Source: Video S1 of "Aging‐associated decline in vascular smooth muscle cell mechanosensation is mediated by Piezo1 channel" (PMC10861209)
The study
The authors culture primary aortic vascular smooth muscle cells from young (12 weeks) and old (58–78 weeks) C57BL/6 mice on arrays of elastic PDMS micropillars. They give single cells a brief mechanical stimulus with ultrasound tweezers and follow the forces the cells exert.

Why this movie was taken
It illustrates the stimulation method. A lipid-encapsulated microbubble (4–5 µm) is bound to the cell membrane through RGD–integrin links. A 10-MHz transducer, at 45° and 11.25 mm from the cell, delivers pulses at 1 Hz for 10 s, intended to apply about 100 pN. The view is a single greyscale panel, apparently bright-field; the regular grid is the micropillar array. No fluorescent marker is evident. The file has no descriptive caption; whether the cell is young or old, the frame interval, the scale and when the pulses start are not stated. The small dark round object near the top is probably the microbubble, but is not labelled.

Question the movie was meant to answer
What, if anything, happens to the microbubble on the cell when ultrasound pulses are applied?

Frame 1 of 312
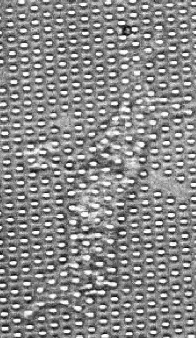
A vascular smooth muscle cell lies spread and probably under tension across the micropillar tips. It shows as an elongated band of uneven texture that disrupts the regular lattice, with side extensions and, at its lower end, a curved edge arching between pillars. Such concave arcs typically form where contractile actin bundles span two anchorage points, though actin is not labelled here.

In these cells, myosin II pulls on actin filaments, and integrin adhesions pass that tension to the matrix-coated pillars, which bend like springs so that each deflection reports local force. Pillars under the cell look less evenly ordered than those outside, consistent with traction, but one frame without a rest reference cannot give force. The pillar-free patch beside the cell may be an array defect.

The small dark round body beyond the upper end of the obvious cell mass is probably the microbubble. If RGD holds it to integrins there, it sits on a thin process too faint to resolve; its attachment cannot be confirmed from this view. Ultrasound should push the gas-filled bubble, tugging integrins and the cortex behind them, to test how the cell adjusts its contractility. The bubble appears intact, but whether pulses have begun is unknown.

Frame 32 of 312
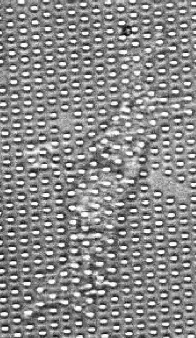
The probable microbubble is already being displaced, while the cell holds a steady mechanical state. Over about the first dozen frames the bubble sits at the end of its range nearer the cell body; near frame 14 it shifts away, holds, and from about frame 29 it returns. The step is only about 5–9% of its width, roughly 0.2–0.4 µm if the bubble is 4–5 µm across. Neighbouring pillars do not share it, so drift of the view is not the cause.

A push followed by recoil of an elastic link to the cell would produce this out-and-back movement, so ultrasound is the likely driver, though one excursion cannot show a rhythm. The link could still be RGD–integrin binding or nonspecific sticking. The bubble has neither burst nor come off.

The cell's outline, side extensions and lower concave arc keep their places, and the pillars beneath it show no shift beyond flicker. Myosin-driven tension and the pillars' elastic resistance therefore stay balanced at this resolution, although actin, myosin and adhesions could turn over unseen.

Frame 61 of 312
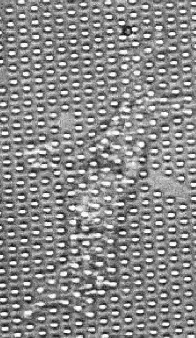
The microbubble makes a second out-and-back excursion, while the cell remains in mechanical balance. It holds the position nearer the cell body until about frame 44, shifts away by the same small fraction of its width, and comes back around frame 60. The previous outward step came about 30 frames earlier, so a rhythm is emerging. If each cycle is one pulse at the stated 1 Hz, the frames are about 1/30 s apart and pulses are already running.

In other cells, pulses push integrin-bound bubbles away from their place and the bubbles retract when the pulse ends, because the bubble–integrin–cytoskeleton link is viscoelastic (PMC10590420). The same mechanism would fit here, although nothing in this view identifies the link.

The cell body, side extensions and lower concave arc keep their positions, and so do the pillars beneath and beside the cell. The grainy changes over the cell are no larger than flicker, so they are not evidence of retraction, spreading or organelle movement. Any change in traction is too small to see by eye.

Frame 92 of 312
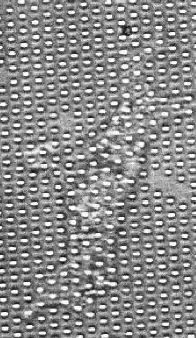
The microbubble completes a third excursion with the same timing, and the cell still shows no resolvable mechanical response. The bubble moves away from the cell body near frame 74 and returns near frame 90, after about 15 frames at each position. A free or drifting bubble would not keep returning to the same two places, so a driven, elastically tethered bubble is now the best reading.

The return starts a little before the whole field changes in fine texture at the end of the interval. That texture change is probably an image-compression refresh. It makes the bubble's rim and the cell's lower edge look less distinct, but it did not cause the movement.

The cell's body, side extensions and lower anchorage points stay put. If the concave lower edge is under actomyosin tension, losing that tension should let the pillars at its ends spring back, and they do not, so its fainter look is not retraction or actin disassembly. The tether has held without visible slippage.

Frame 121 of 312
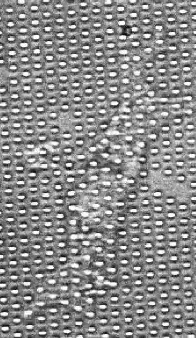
The microbubble again shifts away from the cell body, near frame 103, and returns near frame 120, so the excursions keep a cycle of about 30 frames. Their regularity fits pulses at 1 Hz with the bubble held at each end for about half the cycle. It also shows that the tether recovers within each cycle, without visible slip.

The darker, less even look of the bubble in the last frame belongs to the position nearer the cell body. It may reflect a small change of tilt or height, or the bubble lying differently against the pillar shadows. Because the bubble keeps its size, rupture or gas loss does not explain it.

The cell's mechanical state has not visibly changed. Its body, side extensions and lower anchorage points keep their places, and neither the pillars under it nor those at its flank shift beyond flicker. The lower arc sharpened and blurred again together with fine texture across the field, which is better explained by image compression than by actin disassembly. The repeated load has therefore produced no contraction or relaxation large enough to see by eye.

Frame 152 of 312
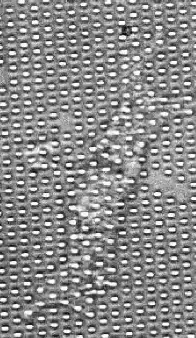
The microbubble repeats its excursion once more, leaving near frame 134 and returning near frame 149, while the cell again shows no resolvable mechanical response. Each step takes only a few frames and is followed by a hold of about half a cycle. This is closer to a force switched on and off than to random jitter of a loosely held bubble. The bubble's size does not change, so its shell appears intact.

The pillars beneath the cell body and along its left flank, where the picture varies most, differ only in grain and brightness and keep their positions. The lower concave edge is clear again and spans the same anchorage points, so the earlier blur was not a loss of the structure bearing on those pillars.

The cell is therefore probably under repeated local load while its overall tension and the pillars' resistance stay balanced. The load may be absorbed close to the bubble, in the integrin link and the cortex behind it, before it reaches distant adhesions.

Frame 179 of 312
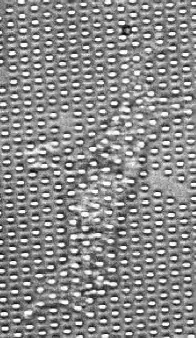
The microbubble moves away from the cell body near frame 164, holds there, and is just beginning to return at the end of the interval. Its dark rim with a paler centre through that hold is its usual look in this position and recurs with each excursion. That argues against swelling or gas loss and fits a bubble pushed or tilted by the pulse and then released.

The cell again holds its mechanical balance. Along its right flank and around the pillar-free patch, where the picture varies most, the pillars keep their spacing and positions while only the grain over the cell body changes. Neither a sustained rise nor a sustained loss of myosin-driven traction is large enough to see by eye. The lower arc looks more broken at the end, but its anchoring pillars have not sprung back, so image compression explains this better than lost tension.

The bubble's attachment, specific or not, has now recovered from repeated excursions without lasting slip.

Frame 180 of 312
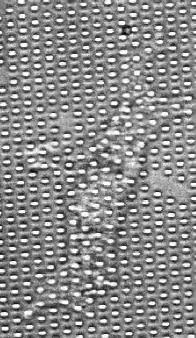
The microbubble is caught partway through its return toward the cell body and does not move measurably across this single frame step. Its dark rim and paler centre look as they did one frame earlier. At about 30 frames per cycle, one step is about 1/30 s if the pulses come at 1 Hz, so a single step samples only a small part of each cycle. Consecutive images in this file are also sometimes nearly identical, so this pause need not be a real halt of the tether.

The cell and its pillars did not visibly change either. The side extension on the left flank and the neighbouring pillars keep their shape and positions, so there is no sudden jump in traction or release of an adhesion large enough to see. Slower responses would not be expected in one step: in vascular smooth muscle cells stimulated in this way, tension rose over about 5 minutes (PMC8791986).

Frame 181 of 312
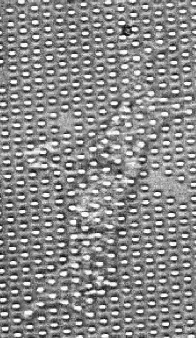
The microbubble completes its return toward the cell body across this single step. Its pale centre darkens and its outline shifts by a small fraction of its width, arriving at the same place and with the same look as after earlier returns. The grain sharpens across the whole field at this moment, so an image-compression refresh probably makes the step look more abrupt than it was. The return had already begun two frames earlier, however, and outward steps occur without such a refresh, so the movement is real. The regular recurrence, with neighbouring pillars still, favours ultrasound pulses acting against an elastic tether.

The cell shows no resolvable mechanical response. Pillars along its left flank and beneath the neighbouring cell body keep their positions, so neither a jump in myosin-driven pull nor an abrupt loss of adhesion is visible. The new texture over the cell body belongs to the image-wide change and is not cytoskeletal movement. The bubble has not burst or come off.

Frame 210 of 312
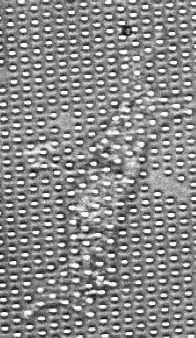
The microbubble makes another full excursion, away from the cell body near frame 194 and back by frame 210, in step with the earlier ones. It does not share this movement with the surrounding pillars, so image-wide fluctuation cannot account for it. The rhythm fits 1 Hz pulses working against a tether that recovers within each cycle, leaving no lasting slip.

The cell stays in mechanical balance, with no visible rise or loss of traction. Its side extensions and lower concave arc keep their anchorage points. The strongest picture changes fall on pillars beyond the obvious cell body, which keep their positions and differ only in brightness and grain. Because those pillars probably carry little or no cell load, they act as a rough control: similar flicker beneath the cell cannot be read as contraction.

The load therefore reaches the bubble repeatedly without a visible change in the cell's pull on distant pillars. The bubble has neither burst nor detached.

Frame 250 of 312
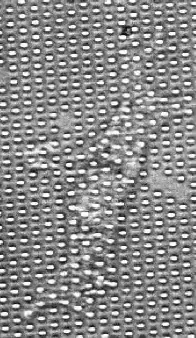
The microbubble keeps cycling, and the cell still shows no visible response. It leaves the position nearer the cell body near frame 225, with a clear dark rim and pale centre, and returns near frame 239, where its centre is darker and its outline more irregular through the last sampled moments. This is one more cycle of a similar size to the earlier ones, not a new disturbance.

The change of look travels with the change of place, so the bubble probably tips or changes height slightly as it is pushed and released; a different overlap with pillar shadows could contribute. Its size stays the same, which argues against swelling or gas loss.

Nearby pillars stay in place as the background grain varies, and the cell's extensions and lower arc keep their anchorage points. The load on the bubble has not visibly altered traction. The cortex and integrins around the bubble may take up most of the displacement, although those structures are not labelled.

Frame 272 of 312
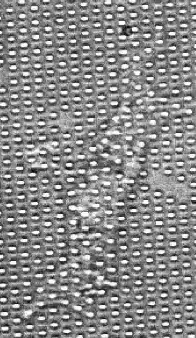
The microbubble shifts away from the cell body near frame 254 and returns near frame 271, adding another reversible cycle, while the cell still shows no visible change in traction. During the outward hold it shows a dark rim around a paler centre; the uneven rim in the last frame marks the return, sharpened by fresh grain across the field. Rupture or steady gas loss through the lipid shell should not reverse in this way, so both are unlikely.

The outward and inward positions have stayed nearly the same from cycle to cycle. In other cells pushed with long pulses, bubbles recovered only partly and residual displacement built up (PMC10590420). No such build-up is evident here, so the tether and cortex behave mainly elastically at this small displacement.

The pillars under the cell body and beside the pillar-free patch keep their positions, as does the lower arc between its anchorage points. The load has neither torn the bubble free nor visibly shifted the cell's force balance.

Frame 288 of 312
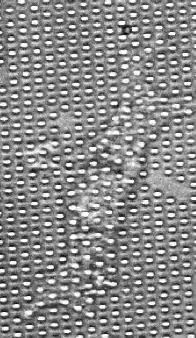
The microbubble stays in the position nearer the cell body until about frame 284, then shifts away again and holds there at the end of the interval, with its rim dark and its centre paler. This is the outward half of the next cycle and comes about 30 frames after the previous outward step, so the rhythm is unbroken. A regular force acting on an elastic tether explains this timing. Image compression alone would not, because this outward step has no matching change across the field.

The pillars along the cell's right flank and around the pillar-free patch keep their positions, as do the anchorage points of the lower arc. The load on the bubble is therefore either too small or too local to shift distant pillars by eye, or has not yet changed myosin-driven pull.

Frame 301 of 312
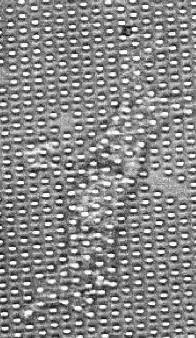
The microbubble holds its outward position for most of the interval and returns toward the cell body at about frames 298–300, completing a tenth excursion. Ten cycles at about 30 frames each match the stated ten pulses at 1 Hz if the frames are about 1/30 s apart, so the movie has probably spanned the whole stimulation. The count also hints that the outward position is the pushed one, but no pulse marker confirms this.

The darker, less regular look in the last frame is the bubble's usual appearance nearer the cell body. Fresh grain across the field coincides with it and recurs at a similar interval, but the return started before the grain changed, and outward steps fall between such refreshes.

Pillars beneath the lower cell body and along its left flank keep their positions, and the lower arc fades only with the grain while its anchorage points stay put. No visible contraction, relaxation or adhesion loss has followed the load.

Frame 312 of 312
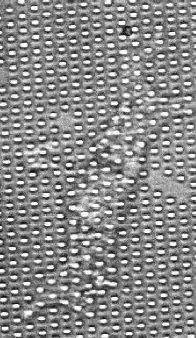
The microbubble ends the movie intact and still tethered, resting in the position nearer the cell body throughout this last interval. It does not make another outward step before the end, but the interval is shorter than the usual hold, so this does not show that stimulation has stopped. The grain smooths across the field, which makes its rim clearer without moving it. Its size is unchanged since the start, which argues against rupture or net gas loss.

Pillars under the upper cell body and around the pillar-free patch keep their positions, and the lower arc, clear again, spans the same anchorage points.

Over the whole movie, the bubble makes ten regular out-and-back excursions of roughly 0.2–0.4 µm, as expected for 1 Hz pulses acting on an elastic tether, while pillars under the cell do not move with it to within about 0.1 µm. Smooth muscle cells stimulated like this raised their tension over about 5 minutes (PMC8791986), so a movie that probably lasts about 10 s would be too short to show that response.

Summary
The vascular smooth muscle cell is a tensed structure: myosin II pulls on actin, integrin adhesions carry the pull to elastic pillars, and the bent pillars push back. The microbubble should add a brief outside load through RGD–integrin links, which the cortex resists and the cell may answer by changing its pull.

From frame 1 to frame 312, the probable microbubble makes ten regular out-and-back excursions, one about every 30 frames. It leaves the position nearer the cell body at about frames 14, 44, 74, 103, 134, 164, 194, 225, 254 and 284, and returns about 15 frames later each time. Each step is about 5–9% of its width, roughly 0.2–0.4 µm if it is 4–5 µm across. In the outward position it shows a paler centre in a clean dark rim; nearer the cell it looks darker and less even, perhaps through tilt, height or overlap with pillar shadows. Its size does not change.

The cell keeps its elongated body, side extensions and concave lower edge. Pillars under it do not move in step with the bubble, to within about 0.1 µm, and show no slow shift beyond that of pillars outside the cell. Its force balance therefore looks steady, although turnover and small traction changes would be hidden.

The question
The movie shows that the probable microbubble is pushed back and forth at a regular rhythm and neither bursts, detaches nor creeps away. Ten cycles match the stated ten pulses at 1 Hz if the frames are about 1/30 s apart, so ultrasound is the likely driver. The return after each step fits an elastic link to the cell; integrin-bound bubbles in other cells are displaced and retract with each pulse (PMC10590420).

Image-wide grain changes recur at a similar interval (frames 32, 61, 92 and onward to 301), but they do not explain the motion: returns begin a few frames before them, outward steps fall between them, and the rest of the field does not share the movement.

Without a pulse marker, the link to ultrasound rests on timing. Which position is the pushed one is not certain, though ten outward excursions favour the outward one. The applied force cannot be estimated. No cell response is visible, but smooth muscle cells stimulated in this way raised their tension over about 5 minutes (PMC8791986), far longer than this movie probably lasts.

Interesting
1. The bubble sits beyond the obvious cell mass, yet it moves while the pillars beside it do not. It may be loading a thin peripheral process, whose cortex and adhesions could respond differently from the cell centre. I am confident that the bubble moves on a compliant link, but not that the link is RGD–integrin. A membrane dye, an integrin-blocking antibody and bubbles without RGD would test this.

2. The lower edge forms a concave arc that keeps its anchorage points throughout. It is probably a contractile actin bundle under steady tension; I am moderately sure, since its fading follows image grain. Labelled actin and myosin, with laser cutting or blebbistatin and pillar tracking, would test whether its end pillars spring back.

3. Thin streaks cross between pillars at the cell's upper right flank and persist to the end. They may be suspended processes or retraction fibres that spread load sideways, though misaligned pillars could look similar. I am unsure. Membrane and adhesion labels, then imaging after cell removal, would tell.

